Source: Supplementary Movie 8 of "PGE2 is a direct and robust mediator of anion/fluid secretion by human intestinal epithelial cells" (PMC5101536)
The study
The authors grow organoids, three-dimensional cultures of epithelial cells around an inner space, from human intestinal biopsies. Fluid secreted into the inner space can enlarge an organoid, so they use change in cross-section area to read out anion and fluid secretion. They test several of the body's own signalling molecules directly on the epithelial cells.

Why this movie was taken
It is one of a set of time-lapse movies, each testing one candidate mediator. Here jejunal organoids, 3 days after passage, are given bradykinin (10⁻⁵ M). The view is a single phase-contrast panel with no fluorescent marker; grey levels show only outline and optical density. Cells were kept at 37 °C and 5% CO2. According to the methods, images were taken every 1 min for up to 60 min; the printed clock runs from 0 hr 00 min to 1 hr 00 min. The exact moment of addition relative to the first frame is not stated. Scale bar 100 µm.

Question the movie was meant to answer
Does the size or shape of the organoids change over an hour with bradykinin, and if so, when and how?

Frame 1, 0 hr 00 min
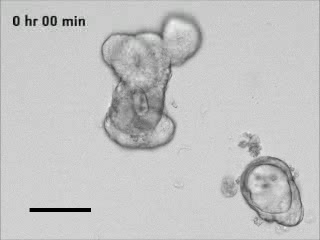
These jejunal organoids are closed sheets of human intestinal epithelium, with the apical face normally turned toward the lumen and the basolateral face toward the medium. In intestinal epithelium, NKCC1 loads chloride across the basolateral membrane and apical channels, chiefly CFTR, release it into the lumen, under control of cAMP and calcium [PMC11082751]. Sodium and water follow, so a sealed organoid that secretes should inflate and its wall should stretch thin.

Bradykinin can reach the basolateral side directly. In other cells its B2 receptor couples mainly through Gq to calcium release, and in whole gut much of its secretory effect passes through prostaglandins and nerves. With no nerves or stroma expected here, the experiment asks whether the epithelium can respond alone.

At the first time point the two organoids differ in form. The smaller has a single open lumen, roughly 75 µm across, inside a distinct wall of cells thickened into a pole at one end; dense bodies over the lumen are probably shed cells. Fluid has therefore already collected there, though its wall is not stretched thin. The larger, about 190 µm long, is folded into several lobes, with only a small, slit-like lumen clearly outlined in its dense middle. A rounded body against its top, lying at another height, is either one more lobe or a separate small organoid. All have room to swell, but one frame cannot show whether secretion is under way.

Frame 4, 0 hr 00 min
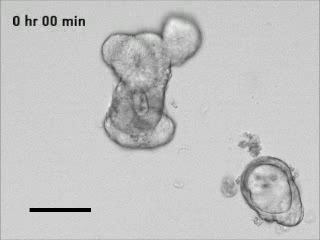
Neither organoid has changed: the clock still reads 0 hr 00 min, and the outer outlines, the open lumen of the smaller organoid and the slit-like lumen of the larger one all keep their size and shape. Because no experimental time has passed, this is the starting state and says nothing yet about whether the epithelium responds to bradykinin. Even if the receptor were already signalling, calcium and ion-channel changes would be invisible in phase contrast. Only the slower build-up of salt and water in the lumen would show, as a larger cross-section and probably a thinner wall.

The smaller organoid should be the easier one to read, since its inner and outer borders are both sharp. In the folded organoid, added fluid might first round out the lobes or open the folds, so its outline could change shape before its area grows much.

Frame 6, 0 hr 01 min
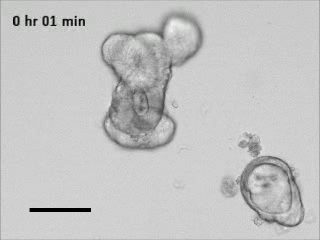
Neither epithelium has measurably swollen or shrunk in the first minute. The smaller organoid keeps the same lumen width, wall thickness and thickened pole, and the larger one keeps its folds. The slit-like lumen in the larger organoid has a slightly crisper edge, but this is within the focus shift seen across the field, so I would not read it as filling.

This does not argue against a response. In other cells, B2-receptor calcium signals rise within seconds, but if that happens here, fluid must still follow the salt and accumulate. A wall displacement of a micrometre or less would be hard to see. What the minute does make unlikely is an abrupt change, such as rapid inflation or a leak that collapses the lumen. The open lumen has held its volume, so its wall probably remains sealed, as it must be for later secretion to show as swelling.

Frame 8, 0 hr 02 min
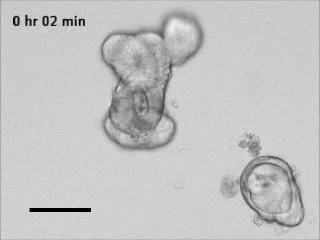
The smaller organoid's outline lies about 1 µm farther out by two minutes, around its top, free side and thickened pole, which would add only some 2–4% to its cross-section. The focal plane is moving at the same time, because one clump of debris blurs while another sharpens, so this may be a different level of the same wall rather than swelling. The larger organoid keeps its lobes and slit-like lumen.

The wall does not thin, as it should if incoming fluid were stretching it. The epithelium may not have started to secrete, or secretion may be small or balanced by absorption. In some other secretory epithelia, calcium signals make cells lose potassium chloride and shrink before much fluid collects, but nothing of that kind can be detected here. In this study's companion movie, a jejunal organoid given prostaglandin E2 has already gained about 7% in area by this clock time with its lumen opening. Prostaglandin made by the epithelium itself could act later, since it must first be produced.

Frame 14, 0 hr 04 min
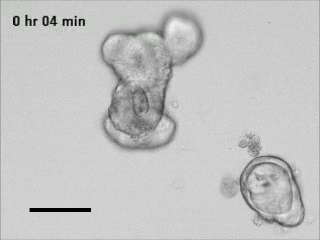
The smaller organoid's outline is about 1.5 µm farther out than at the start by four minutes, a gain of some 3–6% in cross-section, but the epithelium shows no clear inflation. Its top wall is about as thick as before and the thickened pole persists, so fluid is not stretching the sheet. The probable shed cells have come into sharper view, which shows that the focal plane has moved deeper or shallower through the organoid and could account for the larger outline.

The larger organoid's lobes have neither rounded out nor drawn together. Its slit-like lumen has a darker interior and a sharper rim but stays about 23–25 µm wide, so I read this as refocusing rather than fluid entry.

Strong, rapid secretion looks unlikely. In this study's companion movies, jejunal organoids given prostaglandin E2 or acetylcholine have gained about 15% in area by now, with visibly opening lumens. If bradykinin has raised calcium here, the signal has probably not yet produced enough chloride exit to inflate the lumen; absent or scarce receptors would look the same.

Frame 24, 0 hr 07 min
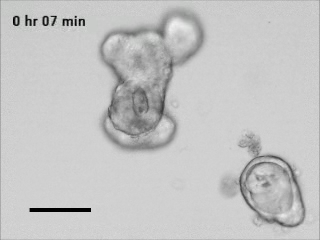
The smaller organoid's outline has moved out by about 2 µm since the start, some 4–7% in cross-section, but its lumen has hardly widened, so the epithelium still shows no clear luminal filling. Most of this came in the first few minutes, while focus was changing fastest, and it has already slowed. The wall is not thinner, and the thickened pole persists. The larger organoid keeps its slit-like lumen and the clefts between its lobes; their softer, slightly broader edges go with blurring of nearby debris.

This weakens the case for a vigorous calcium-driven burst. In intestinal epithelia, calcium-activated chloride secretion typically starts within a minute or so and is often brief; in this study's acetylcholine movie, an organoid has gained about a quarter in area by now. A short, small burst could still explain the slight early growth. So could swelling of the wall cells or a change of focal level. A slower route remains open, in which the cells' own prostaglandins raise cAMP and keep CFTR active.

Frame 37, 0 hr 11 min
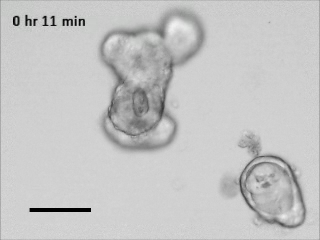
The smaller organoid's outline has crept out by at most another micrometre since seven minutes, to roughly 6–9% above its starting cross-section, but the lumen and wall give no convincing sign of net secretion. The wall is no thinner and the thickened pole persists, so the sheet is not being stretched. The probable shed cells look denser and slightly rearranged, and a curved border around them becomes clear. It runs from a notch in the wall that was visible from the start, so it was probably there already and has come into focus.

In the larger organoid, the lower end of the slit-like lumen has become blunter and its outline perhaps a couple of micrometres longer, but its width stays near 23 µm. The lobes and clefts around it hold their shape. I would treat this as a place to watch rather than a response.

A strong prostaglandin–CFTR response is less likely now: by this time this study's prostaglandin E2 organoid has grown by almost half. The uncertain addition time leaves room for a weak or late one.

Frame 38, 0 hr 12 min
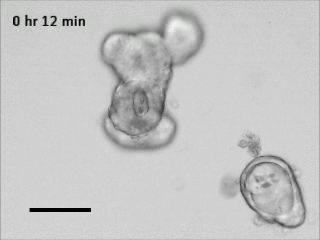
Neither organoid gains or loses volume between eleven and twelve minutes, so the epithelium still shows no net secretion. In the smaller organoid, the lumen, wall and thickened pole keep their dimensions. The probable shed cells hold the same arrangement, so nothing suggests that fluid is stirring the lumen. The whole picture changes texture abruptly at this step, cells and debris alike, so the apparent change in the wall's inner edge is not thinning.

The slit-like lumen in the larger organoid, which I was watching, has not lengthened or widened further, so its blunter end at eleven minutes has not gone on to become a filling lumen.

One minute adds little against a slow response. The steady lumen fits either an epithelium that responds weakly to bradykinin or secretion matched by absorption, and size alone cannot separate these.

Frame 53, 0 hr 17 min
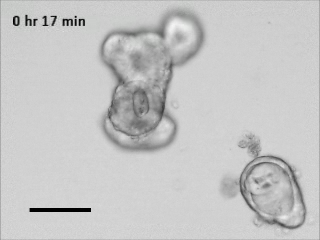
The smaller organoid's growth has almost stalled: between twelve and seventeen minutes its cross-section changes by a percent or less, although the pole now reaches about 4–5 µm farther than at the start. The wall is still not thinner and the open lumen is little wider, so the epithelium shows no clear luminal filling. The larger organoid keeps its lobes and clefts, and its slit-like lumen stays near 23 µm wide.

The centre of the larger organoid's upper lobe darkens, and so does the centre of the rounded body beside it, while their borders stay put. Two neighbours changing together point to a shared shift in height or focus rather than to lumens filling. One of the probable shed cells in the smaller organoid shifts by about 4 µm, with no clear sign of flow.

A prostaglandin–CFTR route strong enough to inflate these organoids is becoming less likely, because five more minutes have added so little. The epithelium may have few working bradykinin receptors, or may couple them weakly to sustained chloride exit. A late or absorption-balanced response remains possible. Organoids of the same kind do swell in this study's companion movies, but these two have not been tested with a known stimulus.

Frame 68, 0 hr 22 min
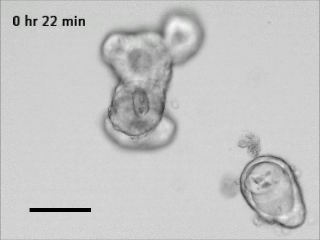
Neither organoid gains clear volume between seventeen and twenty-two minutes, so the epithelium still shows no net secretion. The smaller organoid keeps its outer outline to within half a micrometre, and its lumen and thickened pole hold. One of the probable shed cells drifts about 4 µm toward the wall while its neighbours stay put. In the larger organoid, the slit-like lumen and surrounding clefts hold their dimensions.

The one progressive change is inside the larger organoid's upper lobe, where the dense centre darkens and becomes a rounded profile about 40 µm across. The centre of the rounded body against this lobe darkens over the same minutes, which a local lumen opening would not explain. The upper part of the structure has probably tilted or shifted in height, bringing buried cell masses or a small lumen nearer focus; no outer border moves outward.

A slow prostaglandin–CFTR response strong enough to inflate these organoids therefore looks still less likely, though weak or absorption-balanced secretion is not excluded.

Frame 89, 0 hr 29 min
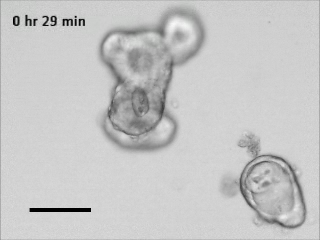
The smaller organoid's cross-section grows by no more than about 1% between twenty-two and twenty-nine minutes, so the epithelium still builds up no clearly detectable net fluid. Its wall thickness and thickened pole persist. One of the probable shed cells has continued to drift toward the wall, ending roughly 10 µm from its place at eleven minutes while its neighbours barely moved. It may be settling or turning within the lumen, and no general flow is seen.

In the larger organoid, the slit-like lumen stays 23–24 µm wide. The dense centre of the upper lobe has stopped darkening and its borders have not moved outward, as would be expected if a filling lumen were pushing on them. The matching dark centre in the neighbouring rounded body has also stopped deepening, so the two still behave together.

Nearly half an hour without strong cumulative swelling argues against sustained chloride secretion that outpaces absorption. In this study's companion movies, the prostaglandin E2 organoid has nearly doubled in area by this time and the acetylcholine one has gained half. Bradykinin probably has little direct secretory effect on these jejunal cells, although receptor signalling that does not move much fluid would be invisible here.

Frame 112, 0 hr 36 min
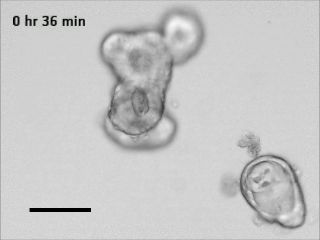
The smaller organoid's outline changes by less than a micrometre between twenty-nine and thirty-six minutes, so the epithelium still accumulates no clearly detectable net fluid. It keeps its lumen width, wall thickness and thickened pole, and the probable shed cells over its lumen hold nearly the same arrangement. The larger organoid's lobes and the clefts between them also stay put. The dense centre of its upper lobe has not enlarged, and the dark centre of the neighbouring rounded body is fading again.

Inside the slit-like lumen, the small dense bodies look different and its lower end seems slightly blunter, but the lumen is no wider. Loose material, perhaps shed cells or mucus, may be settling or turning, or the focus may have shifted slightly; neither requires secretion.

The lasting steadiness makes a delayed prostaglandin–CFTR response less likely, though weak secretion matched by absorption would look the same. The unchanged open lumen also gives no sign that its epithelial barrier has failed.

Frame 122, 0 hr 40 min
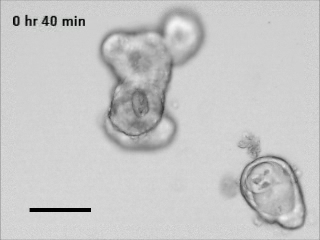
Neither organoid clearly swells or shrinks between thirty-six and forty minutes, so the epithelium still shows no detectable net fluid movement. Both organoids and the debris beside the smaller one slip the same way by 1–2 µm, a passive drift rather than a cell response. The smaller organoid keeps its lumen width, wall thickness and thickened pole, and the larger one keeps its lobes, clefts and slit-like lumen. The probable shed cells in the smaller organoid remain clustered, and the loose bodies in the slit-like lumen show no steady movement that would suggest inflow.

The smaller organoid's outline is now about 8–12% larger in cross-section than at the start, most of it gained in the first eleven minutes. The wall has not thinned, and the lumen is only a few micrometres wider, so little of this is clearly fluid. If the lumen is roughly ellipsoidal it holds about 0.25 nL, and an uncertainty of 2–3 µm in each dimension would hide roughly 10%, or 25 pL. Bradykinin therefore seems to evoke little sustained chloride exit, whether because receptors are scarce or because their signal couples weakly to CFTR and other channels; the movie cannot tell these apart.

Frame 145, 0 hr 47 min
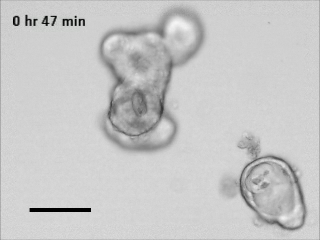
Neither organoid gains volume between forty and forty-seven minutes, so the epithelium still shows no detectable net secretion. The smaller organoid keeps its outer outline, lumen width, wall thickness and thickened pole, and the probable shed cells stay clustered in nearly the same arrangement.

In the larger organoid, the slit-like lumen becomes narrower, from about 24 to 20 µm at its middle, mainly because one long rim moves inward; its length and the lobes around it hold steady. Secretion should widen it, so this change runs the wrong way. Slight absorption or a shift of the surrounding cells could narrow it, but so could a change in focal plane across a curved cavity. I would not call it a response, because the larger open lumen nearby shows no matching loss.

The upper lobe's dense centre is fading and softening without its borders moving, and the dark centre of the neighbouring rounded body has gone. That shared reversal speaks against a second lumen filling there and favours a change of height or focus, which may also contribute to the narrowing slit.

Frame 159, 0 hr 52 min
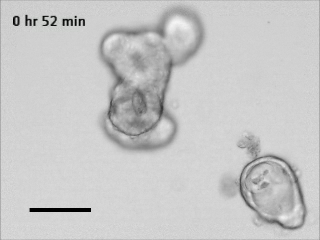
Neither organoid gains volume between forty-seven and fifty-two minutes, so the epithelium still shows no detectable net secretion. The smaller organoid keeps its lumen width, wall thickness and thickened pole, and the probable shed cells over the lumen hold their arrangement. The larger organoid keeps its lobes and clefts.

The slit-like lumen's upper end looks slightly more pointed and its middle narrows by another 1–2 µm, to about 18–19 µm, while its length holds. It is certainly not filling. Slight fluid loss or cell rearrangement remains possible, though a focus change is enough to explain it, since the upper lobe's dense centre goes on fading over the same minutes.

Sustained chloride secretion strong enough to inflate these organoids is unlikely. Bradykinin may still raise calcium or prostaglandins in these cells without moving much fluid.

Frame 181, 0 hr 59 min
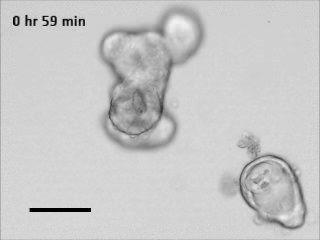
Neither organoid gains or loses clear volume between fifty-two and fifty-nine minutes, so the epithelium completes almost the whole hour without strong net secretion. The smaller organoid keeps its outline, lumen, unstretched wall and thickened pole. The larger one keeps its lobes and clefts, so fluid is not opening its folds either. Its slit-like lumen goes on narrowing slowly, by another 1–2 µm to about 17 µm, so slight fluid loss, cell rearrangement or a continuing change of focal level all remain possible there.

Bradykinin therefore probably drives little sustained chloride exit from these jejunal cells. Its secretory effect in whole gut is known to depend largely on prostaglandins from other cells and on nerves, and their expected absence here could explain the quiet epithelium. Scarce receptors or weak coupling to CFTR would look the same. Jejunal organoids swell strongly with prostaglandin E2 in this study's companion movie, but these two, without a stimulated test of their own, cannot exclude a brief, weak or absorption-balanced response.

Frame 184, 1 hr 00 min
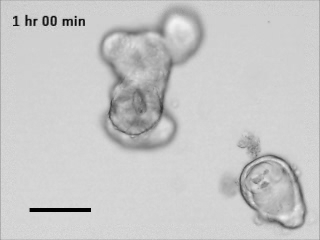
The epithelium ends the hour without strong net fluid secretion, and in the last minute neither organoid's outline, lumen or folds change beyond frame-to-frame flicker. The smaller organoid still has a thick wall and its thickened pole, where a steadily filling lumen should have stretched both. Its outline is about 8–12% larger in cross-section than at the start, a plateau it has held since about forty minutes.

So the answer from these two organoids is that 10⁻⁵ M bradykinin causes no strong or progressive swelling in an hour: at most a small, early enlargement of one organoid that focus change may explain, and a late narrowing of the other's slit-like lumen from about 24 to 17 µm. In this study's companion movies, prostaglandin E2 raises area about 2.5-fold in an hour, acetylcholine by half and histamine by about a quarter. These cells probably do not sustain enough chloride exit, through CFTR or calcium-activated channels, to draw in much fluid. This fits a bradykinin effect that in whole gut depends largely on stromal prostaglandins and nerves, but the movie does not test that route, nor show whether these cells carry the receptor. Brief, weak or absorption-balanced secretion remains possible, and adding forskolin to these same organoids would show whether they can swell.

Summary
These jejunal organoids are closed epithelial sheets. In intestinal epithelium, chloride loaded by NKCC1 leaves through apical channels such as CFTR [PMC11082751]; sodium and water follow, so net secretion should inflate the lumen and stretch its wall. In other cells, bradykinin's B2 receptor raises calcium and can trigger prostaglandin production, either of which could open this pathway.

Neither organoid showed clear inflation. At 0 min, the smaller organoid already had an open lumen about 75 µm across and a thickened pole, both of which persisted to 1 hr. Its outline moved outward by about 2 µm in the first 7 min, then more slowly, adding roughly 4–7% to its cross-section by 7 min and 8–12% by 40 min, with no further growth. Its wall did not thin and its lumen widened by only a few micrometres. Most of the gain coincided with an early focus shift. The folded organoid kept its lobes throughout, but its slit-like lumen narrowed from about 24 µm at 40 min to 17 µm at 1 hr. The centre of its upper lobe darkened and faded again along with that of a neighbouring rounded body, probably a shared change in height or focus.

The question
Partly answered: these two organoids show no strong or progressive swelling or collapse after 10⁻⁵ M bradykinin. The smaller one may have enlarged slightly and early, but this is close to focus error. The study's companion movies show what a response looks like: over an hour, jejunal organoids at the same age after passage reach about 2.5 times their area with prostaglandin E2, 1.5 times with acetylcholine and 1.25–1.3 times with histamine, with lumens plainly opening. Serotonin gives an early gain of under 10%, about the size seen here, although its organoid's lumen also becomes clearer.

Bradykinin therefore probably drives little sustained net secretion here. The movie cannot exclude brief, weak or absorption-balanced secretion, or show whether the receptor is present. The addition time is unknown, no vehicle movie shows the baseline drift, and these two organoids were not themselves tested with a known secretagogue.

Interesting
First, a rounded border about 50 µm across encloses the probable shed cells in the smaller organoid. It is clear from about 11 min and joins a notch in the wall that is visible at the start. It could be a partly separate luminal compartment, an inward fold or a bud seen face-on. I am moderately sure of the border but unsure of its nature; confocal stacks with actin and nuclear labels would distinguish these.

Second, the slit-like lumen narrows by nearly a third in the last 20 min while the open lumen does not. Local absorption, cell rearrangement or focus could explain it. I am confident of the narrowing in the image but not of its cause. Volumetric imaging with a luminal dye, with and without the sodium-channel blocker amiloride or an NHE3 inhibitor, would test absorption.

Third, the smaller organoid's outline expands early, by 4–5 µm at the pole by 17 min, without matching wall thinning or lumen growth. This could be a small calcium-driven secretion, swelling of the wall cells or a change of focal level; confidence is low. Calcium imaging alongside volume measurement, with vehicle, a B2 antagonist and forskolin controls, would separate these.

